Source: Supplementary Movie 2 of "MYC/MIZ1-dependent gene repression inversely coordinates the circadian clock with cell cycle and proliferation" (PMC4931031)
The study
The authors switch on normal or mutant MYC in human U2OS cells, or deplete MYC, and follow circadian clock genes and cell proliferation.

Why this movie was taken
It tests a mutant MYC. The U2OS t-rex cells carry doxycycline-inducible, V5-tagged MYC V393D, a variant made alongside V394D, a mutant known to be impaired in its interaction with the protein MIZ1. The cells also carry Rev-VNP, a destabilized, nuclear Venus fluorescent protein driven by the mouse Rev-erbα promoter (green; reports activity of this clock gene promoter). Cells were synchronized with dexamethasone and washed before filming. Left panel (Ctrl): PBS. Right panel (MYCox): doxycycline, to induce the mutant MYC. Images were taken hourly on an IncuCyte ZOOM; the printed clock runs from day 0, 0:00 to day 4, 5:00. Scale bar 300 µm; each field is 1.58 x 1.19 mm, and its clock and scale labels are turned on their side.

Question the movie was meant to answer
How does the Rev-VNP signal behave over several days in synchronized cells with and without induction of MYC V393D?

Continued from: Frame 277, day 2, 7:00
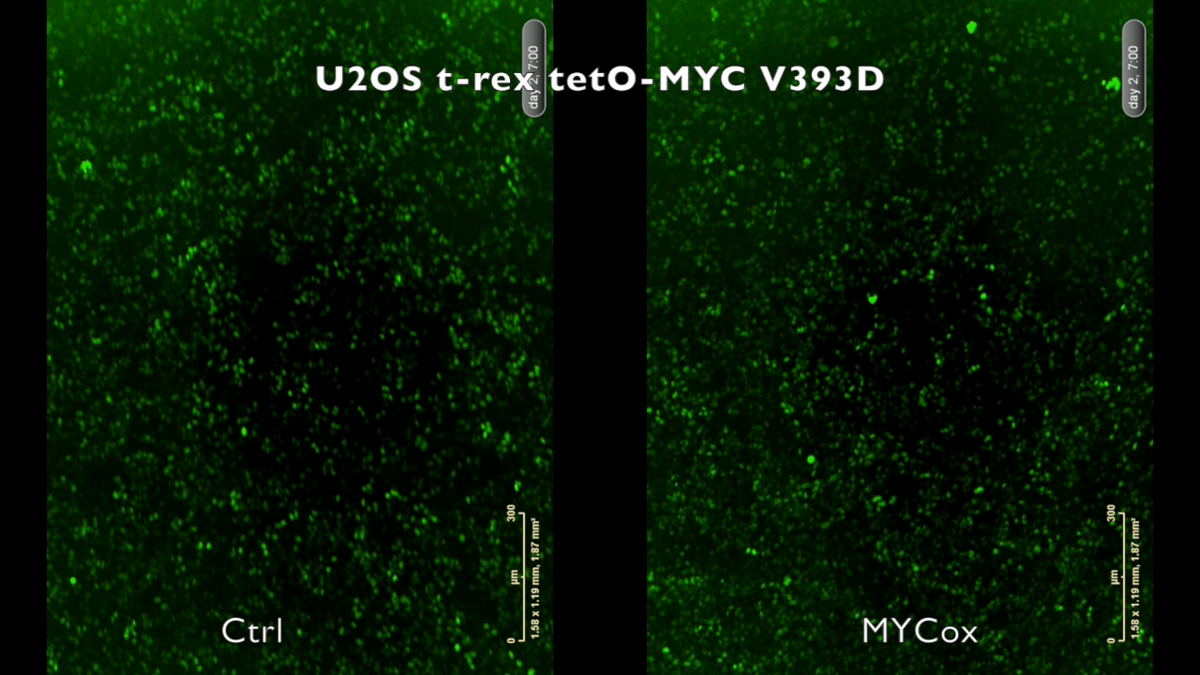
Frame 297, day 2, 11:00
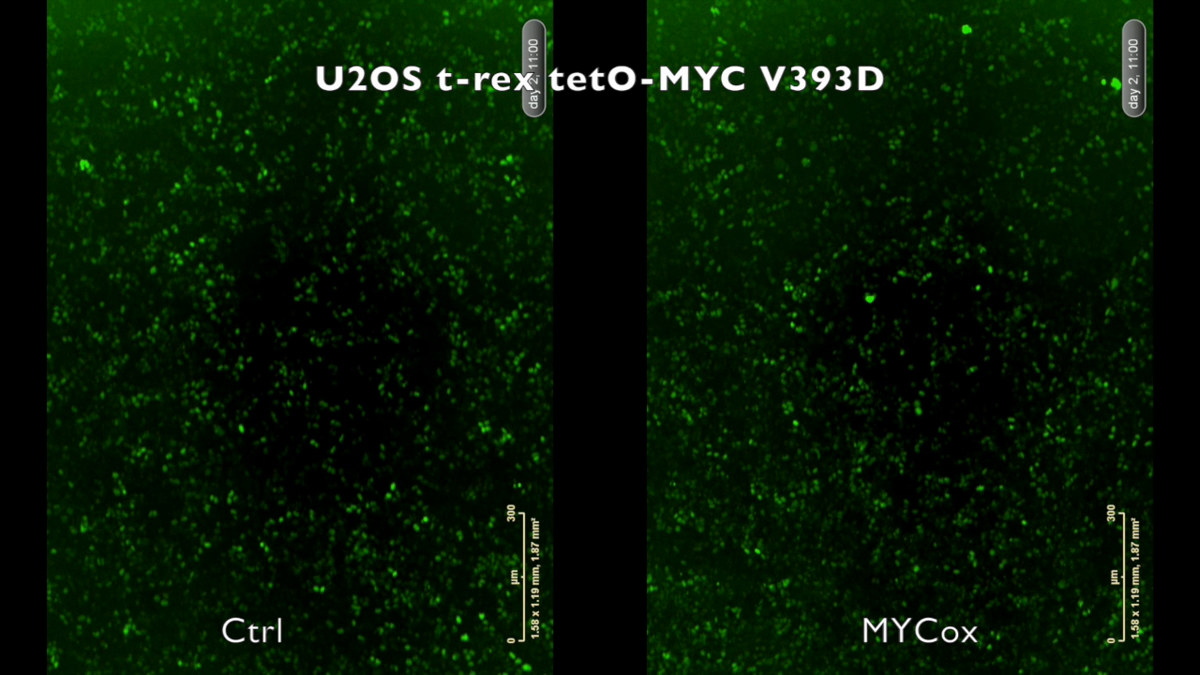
Cells in both cultures are beginning their third shutdown of Rev-VNP, as breakdown of Venus overtakes its synthesis. Control nuclei soften gradually after about 56 h and are modestly dimmer and sparser by 59 h. PER and CRY are probably inhibiting CLOCK-BMAL1 again. The second decline set in at about 31-32 h, so the cycle remains about a day long.

Cells induced for MYC V393D turn down at the same time: they soften at 57-58 h and by 59 h have lost about a sixth of their signal, as controls have. They crested slightly later than controls but enter repression alongside them, so any delay is at most about an hour here and the mutant has not held the promoter on. Hourly sampling and focus changes limit the comparison.

One round, bright doxycycline-treated cell vanishes by 57 h, probably by dying and detaching; the long-lived bright cell near the dark centre persists.

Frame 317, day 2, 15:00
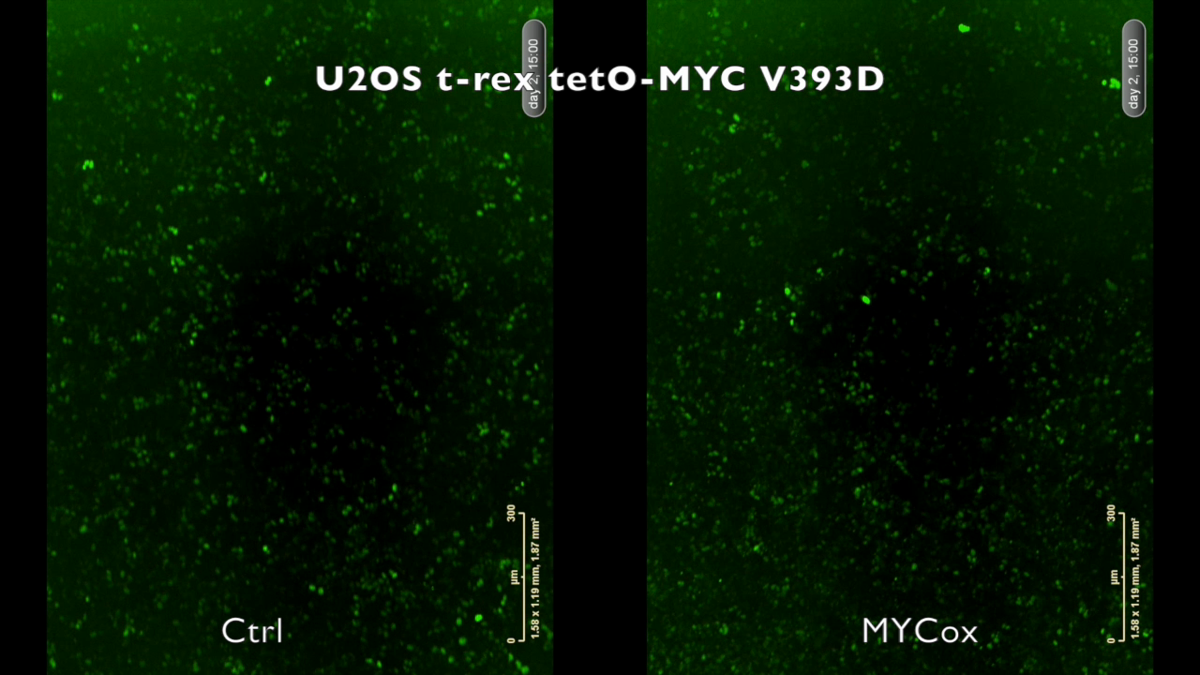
Most cells in both cultures are now in the steep part of the third Rev-VNP shutdown, so Venus is being degraded well faster than it is made. Control nuclei thin out hour by hour and have lost about a third more of their signal by 63 h. The second decline passed through a similar stage at about 35-38 h, which keeps the period near a day. PER and CRY are probably again suppressing CLOCK-BMAL1.

Cells induced for MYC V393D dim over the same hours and by a similar fraction, and their crowded end has lost much of its signal by 63 h. Repression therefore still works with the mutant induced, at almost the same time as in controls; any delay in this fall is probably under an hour or so, too small to separate from hourly sampling in one field per condition.

The long-lived bright cell near the dark centre persists, now more elongated. A cell nearby brightens while its neighbours fade, so it is probably out of phase or becoming compact.

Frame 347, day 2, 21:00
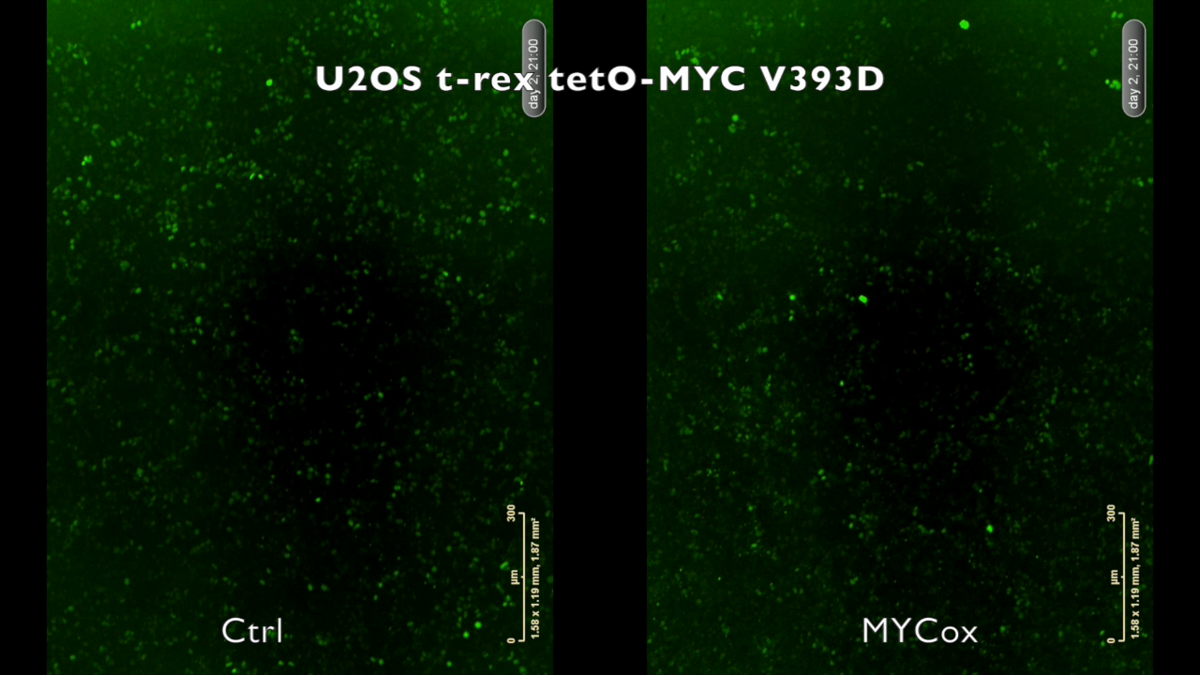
Most cells in both cultures have reached a third Rev-VNP trough. Their nuclei fade to a low at about 67 h, as transcription stays low and remaining Venus is degraded. Earlier troughs lay near 17 h and 40-42 h, so the interval is still about a day. PER and CRY are probably still restraining CLOCK-BMAL1 in most cells.

Control cells keep many visible nuclei even at this low point, and away from the dark centre patches brighten at 68-69 h while nuclei in the centre stay flat. Individual clocks are probably drifting apart, so some cells restart before others; higher cell number could also fill in the trough.

Cells induced for MYC V393D dim about as completely, to some two fifths of their peak, bottom out at about the same hour, and show the first faint recovery by 69 h. Their trough therefore gives no sign of a delay. The long-lived bright cell persists. The nearby cell that brightened stays bright against the trough and is becoming small and round, as a rounding or dying cell would.

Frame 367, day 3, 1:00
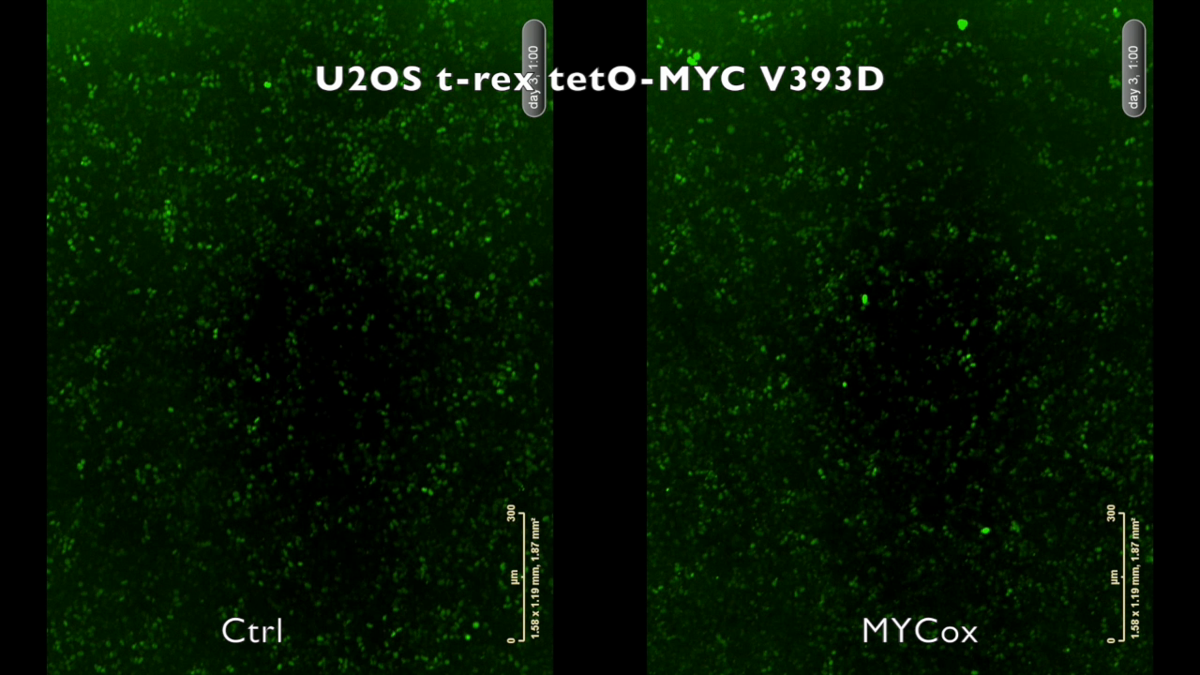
Most control cells have begun a fourth round of Rev-VNP expression, so CLOCK-BMAL1 is probably driving the promoter again as PER and CRY clear. Their nuclei, lifting gently since about 68 h, are clearly brighter and more numerous by 73 h, including in the dark centre, which joins from about 70 h. Earlier lifts began near 20 h and 43 h, so the roughly daily cycle has persisted for three days after one dexamethasone pulse. This rise starts from a less empty trough, consistent with clocks drifting apart and with more cells.

Cells induced for MYC V393D also restart: faint nuclei multiply from about 69-70 h, around the dark centre and in the sparser region, but stay slightly dimmer on the whole. The mutant has not stopped the oscillator; a small delay or weaker amplitude both remain possible.

The long-lived bright cell stays lit. The nearby cell that had brightened and become compact disappears between 69 and 70 h, too abruptly for the shared rhythm, so it probably died and detached or flattened.

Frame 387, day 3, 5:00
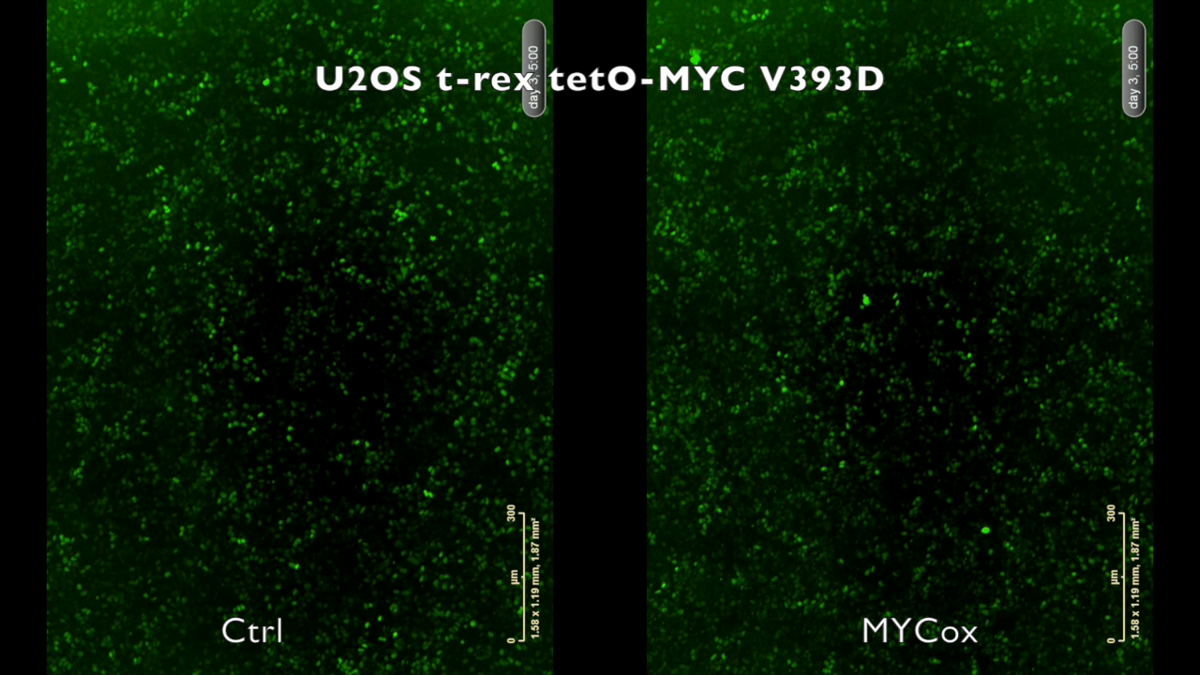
Most cells in both cultures are still driving Rev-VNP upward in the fourth cycle, with Venus synthesis outpacing its breakdown. Control nuclei brighten gradually from 73 to 77 h, and many emerge in the dark centre, which had lagged behind. A few control patches that lit up early, including one tight cluster, gain little or soften while the centre climbs. Cells there may be nearing their peak ahead of others, which would support the idea that individual clocks are drifting apart, though cell movement could also loosen a cluster.

Cells induced for MYC V393D climb over the same hours, and their nuclei multiply around the dark centre and in the sparser region. The gap with controls looks small now, so the mutant has not visibly blunted this activation; the next decline will test the suspected delay better.

A very bright, lobed clump at the sparsely seeded end of the doxycycline culture, present since about 44-46 h, disappears by 74 h, probably because rounded or dead cells detach. The long-lived bright cell persists.

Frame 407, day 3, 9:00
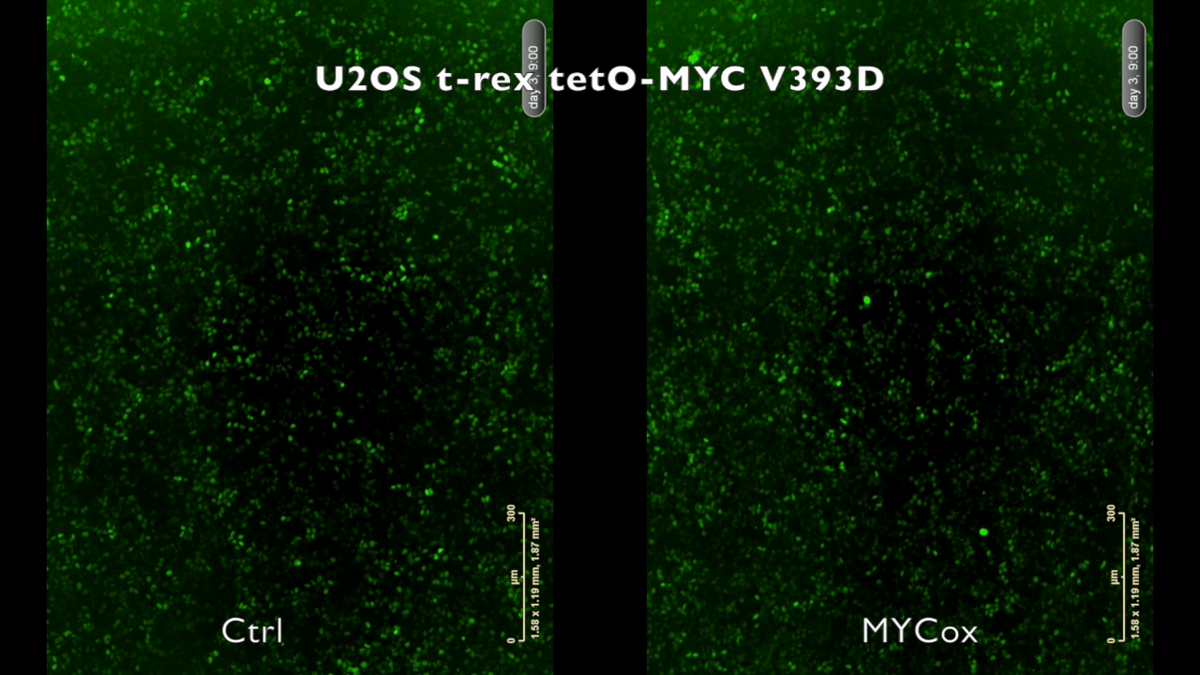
Control cells appear to be nearing their fourth Rev-VNP peak, with Venus synthesis and breakdown coming close to balance. Nuclei in and around the dark centre still gain between 77 and 81 h, some along its edge clearly, while most others hold roughly steady and no general decline has begun. The third peak held at about 52-55 h, so the cycle remains about a day long. The early, tight control cluster opens into separate, softer nuclei, so cell movement explains at least part of its change. Neighbours still brightening as it softens fit individual clocks drifting apart, which would broaden the population peak.

Cells induced for MYC V393D also keep a high state, with modest gains around the dark centre and in the sparser region. The mutant still permits strong activation; a small delay cannot be judged until both cultures fall.

The long-lived bright cell becomes rounder and more compact but stays lit, so its brightness partly reflects shape and probably not the shared rhythm.

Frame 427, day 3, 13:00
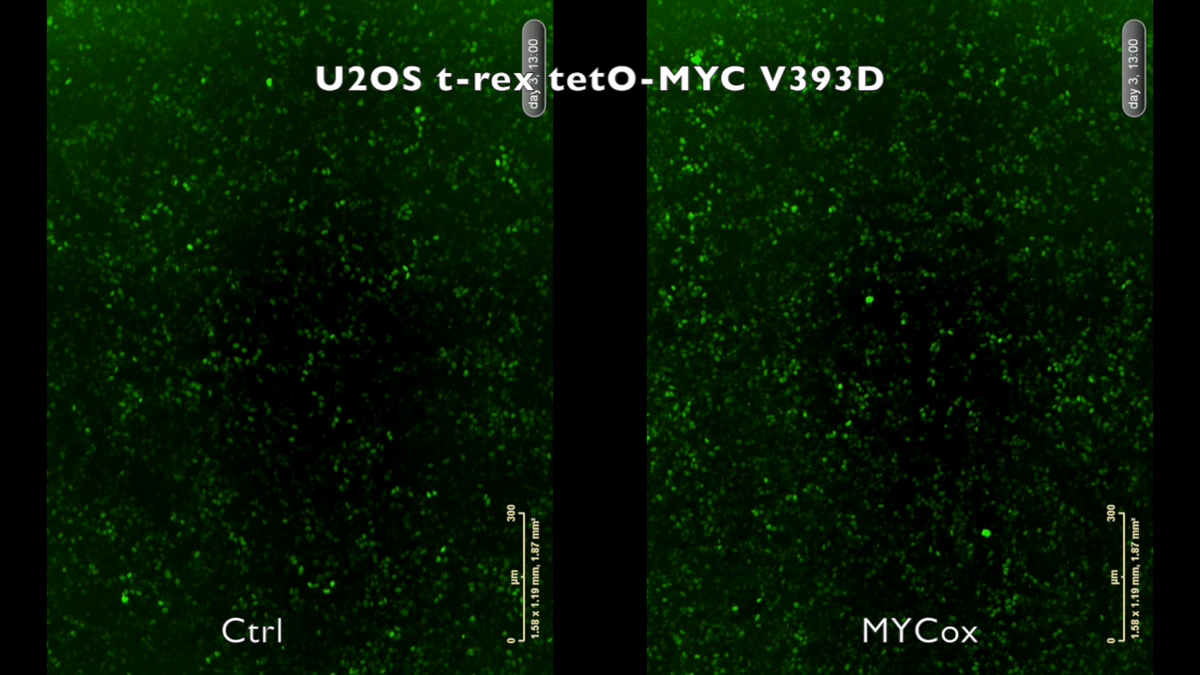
Control cells are starting their fourth Rev-VNP shutdown, as breakdown of Venus overtakes synthesis. Nuclei are softer and sparser by 85 h than at 81 h, and the loss is gradual rather than a sudden step, which argues against a focus jump. PER and CRY are probably inhibiting CLOCK-BMAL1 again. The two previous declines began near 31 h and 56 h, so the cycle runs slightly longer than a day. The fall is patchy, with groups of bright nuclei left among dim ones, which fits individual clocks drifting apart.

Cells induced for MYC V393D largely hold their high state to 84 h, and by 85 h only some faint nuclei are softening, whereas controls have lost about a fifth of their signal. This is the clearest lag so far. Visible nuclei are now similarly numerous at both ends of the culture, so uneven seeding explains it less well than before, but one field per condition still cannot tie it to the mutant.

The long-lived bright cell stays lit, as does another at the originally crowded doxycycline end, apparently outside the shared rhythm.

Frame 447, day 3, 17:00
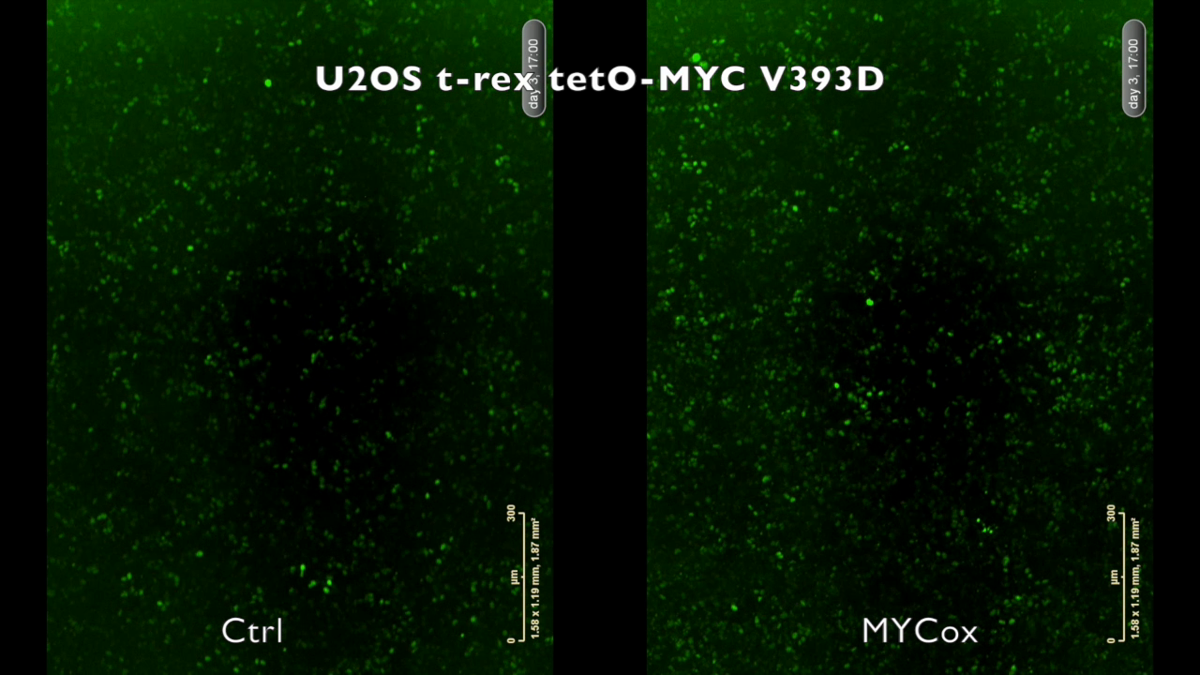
Most cells in both cultures are now well into their fourth Rev-VNP shutdown, with Venus breaking down faster than it is replaced. Control nuclei, already softening at 85 h, keep thinning and are faint across much of the field by 89 h. The third fall was at this stage near 61-63 h, so the cycle still runs slightly longer than a day.

Cells induced for MYC V393D, still bright at 85 h, dim progressively from about 86 h, and at 89 h stand about where controls stood two to three hours earlier. The mutant still permits the shutdown. The lag is larger than in the previous fall, when both cultures declined nearly together, so it could be a growing delay or chance drift between two wells. A small group beside the dark centre stays bright while its neighbours fade, as out-of-phase cells would.

The bright cell at the originally crowded doxycycline end breaks into several small pieces by 86 h, which linger and weaken, strongly suggesting apoptosis. It had been compact and bright for some 18 h, too long for mitosis, so its brightness probably reflected rounding before death rather than promoter activity. The long-lived bright cell survives.

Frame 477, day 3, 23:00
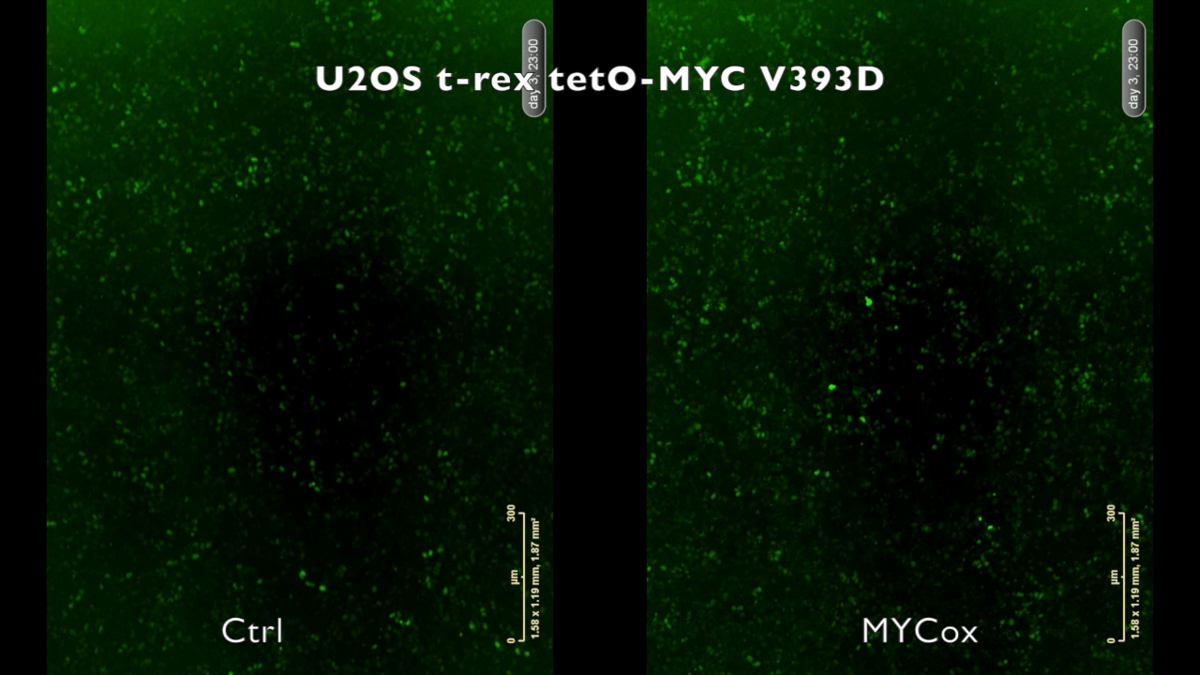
Most cells in both cultures have reached their fourth Rev-VNP trough, so the repressive phase still recurs almost four days after one dexamethasone pulse. Control nuclei fade further to about 92-93 h, then level off. By 95 h a few patches away from the dark centre look brighter, while nuclei in the centre stay faint, as in the previous trough. PER and CRY are probably still restraining CLOCK-BMAL1 in most cells, with the earliest clocks perhaps restarting. Troughs near 40-42, 67 and now 92-94 h fit a cycle slightly longer than a day.

Cells induced for MYC V393D dim to about 94 h, then begin to turn. Here the order is reversed: nuclei inside the dark centre are already brightening by 94-95 h, ahead of the rest. The population low is shallower than in controls, a little over half the preceding peak rather than just under half, as expected if clocks within the culture are spreading apart.

In the group that stayed bright beside the dark centre, most nuclei now fade, supporting late phase. One instead becomes brighter and more compact, so it is probably rounding. The long-lived bright cell persists, and the apoptotic fragments linger, weaker.

